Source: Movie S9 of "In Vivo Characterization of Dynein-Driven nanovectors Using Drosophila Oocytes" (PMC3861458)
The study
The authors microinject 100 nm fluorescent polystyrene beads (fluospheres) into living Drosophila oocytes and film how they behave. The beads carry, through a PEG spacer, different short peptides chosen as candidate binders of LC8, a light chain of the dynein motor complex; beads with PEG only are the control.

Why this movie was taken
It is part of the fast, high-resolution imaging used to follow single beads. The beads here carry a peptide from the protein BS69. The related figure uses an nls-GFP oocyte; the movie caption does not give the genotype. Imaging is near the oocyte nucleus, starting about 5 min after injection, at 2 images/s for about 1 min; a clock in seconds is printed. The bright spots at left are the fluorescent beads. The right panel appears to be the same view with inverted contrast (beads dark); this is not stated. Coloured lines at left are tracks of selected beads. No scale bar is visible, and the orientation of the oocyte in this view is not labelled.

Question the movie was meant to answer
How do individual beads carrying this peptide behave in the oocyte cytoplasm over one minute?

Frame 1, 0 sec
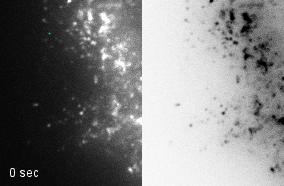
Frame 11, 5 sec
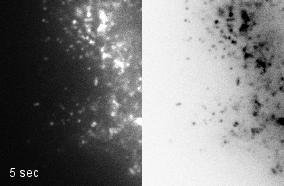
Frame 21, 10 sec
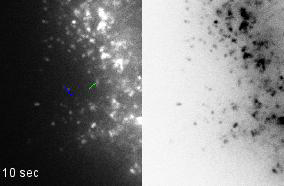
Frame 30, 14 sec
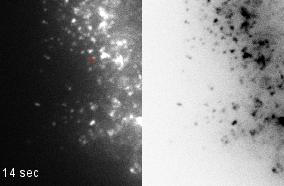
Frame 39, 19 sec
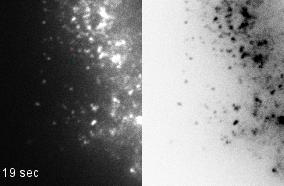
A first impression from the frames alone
A smooth row of nearly still beads that seems to gain members and stop a run. The frames show a gently curved row of separate spots with none detected beyond. Over the minute a spot appears in it near 17 s and stays, an outward run near 36-39 s loses speed and ends in line with it, and another spot appears at its lower part from about 46 s. Inference: beads may be reaching and being held at a real boundary such as the nuclear envelope or cortex, where minus ends or dynein anchors could lie. That would link short runs to the nuclear-envelope aggregates seen 45 min after injection in another movie of the study. No membrane is visible, and the limit of the spread bolus or of the focal plane could also make such an edge.

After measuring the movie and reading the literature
Beads line up along the egg cell's front
In one fly egg cell, the outermost beads sit along what the paper itself marks as the cell's front boundary and jitter less than beads deeper in, but whether anything holds them there was not tested.

The test that would decide what holds these beads, a fast movie of PEG-only or dynein-blocked beads with a membrane marker, is not available. This report covers one movie of one oocyte.

The row is there. Its members jitter by a median 0.34-0.57 px, depending on how near the line they must be (7-13 tracks), against about 1.16 px for 16-22 tracks just inside, with p at or below 0.009 at every cut. A spot near the line is found again after 10 s in 82% of cases, against 55% and 47% deeper in. Beads at the lower edge of the bolus, away from the line, move like interior beads (16 tracks, p=0.51), so a mere edge does not make beads still; the direct comparison of row and lower edge is not significant (p=0.07).

Several measurements go against the first reader. The row drifts by several pixels; 11 of 15 tracks end further from the fixed boundary line than they began. MSD slopes do not separate row from interior, and no row bead meets the paper's cut for static. Three of three new spots brighten in place, with no run leading to them, and may be focus changes. Of two outward runs that end near the line, one bead stays and the other, the 36-39 s run, slows smoothly, then creeps back inward and dims.

What the boundary is can be read from the source paper. Fig 5a' is this movie turned upside down: six of six landmark beads fit to under one movie pixel, and the line labelled anterior boundary of the oocyte runs just outside the row. The nucleus lies outside the box, so the cortex half of the interpretation stands and the nuclear-envelope half fails. The two runs and one static row bead are plotted there.

Other evidence concerns populations. Bead lines appear at the anterior in 2 of 2 LC8-binding movies opened and not in 2 of 2 controls, although some PEG-only beads touch that edge. Figs 3 and 4 show the line lost with colcemid, anti-Dhc or competing peptide and perturbed in mutants. That supports transport to the front; it does not show a tether.

The nearest known result is the source itself, followed by bicoid mRNA particles anchored at the oocyte anterior and transport-trap of gurken RNA. What is left is a measured drop in jitter near the boundary in one oocyte, which a thin cortical layer and a membrane could give without any anchor. The interest is low.

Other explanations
1. Nuclear envelope: 2%. Nucleus outside the box and line labelled anterior boundary.
2. Edge of the spread bolus or focal plane only: 7%. For: no membrane visible, light falls off leftward. Test run: beads at the lower bolus edge, away from the line (16 tracks), wander like interior beads (p=0.51), so an edge alone does not give stillness. But row against lower edge is p=0.07, not significant.
3. Passive confinement or crowded cortical layer without an anchor: about 55% as the reason for low mobility. Nothing here excludes it; creep back after a stop favours it. Absence of a PEG-only or Mut3 line speaks to arrival, not holding.
4. New row spots are focus changes: about 65% for the 3 spots that brighten in place. It does not explain the 2 tracked runs.
5. Tracking bias, with still beads tracked longer: applies to both groups; matched windows keep the difference. Crowding does not explain persistence, since chance is lowest at the row.
6. Shared drift makes beads seem to leave: plausible for the 11 of 15, not separable here.

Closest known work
PMC3861458 (source, opened): nearest; same movie, boundary, runs and a static bead. Left as new is only the measured drop in jitter near the line in this one oocyte.
PMC5125753 (opened, keyword passages): bicoid mRNA particles (110-120 nm) move by dynein near the oocyte anterior; static and moving particles are shown against an anterior line, and FRAP shows stable anchoring independent of microtubules. Same cell, place and particle size; differs in cargo and in that anchoring was tested. It cites Delanoue 2005 and 2007 for gurken RNA held by static dynein; those papers were not opened.
PMC2980492 (opened, keyword passages): gurken RNA, anterior transport then trapping at the anterodorsal corner. Same transport-trap logic; differs in cargo and in proposing an RNA element for the trap.
PMC4943857 (abstract in search only): Shot/Patronin cortical foci hold minus ends.

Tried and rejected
Nuclear envelope as the boundary. Repeated or spliced frames: none seen, frame differences steady at 4.8-5.3. Crowding, brightness or track-length bias as the cause of low jitter. Bolus edge alone as the cause: lower edge resembles interior, but row against lower edge is only p=0.07. Log-log MSD slopes (0.5-1.3 in the row) do not separate row from interior, since medians 0.92 and 0.79-1.06 overlap, and shared drift inflates them. By the paper's own cut of 0.1 none of the row tracks is 'static'. Whole-field drift estimate not used, as flows are local. Checks failed or gave no output.

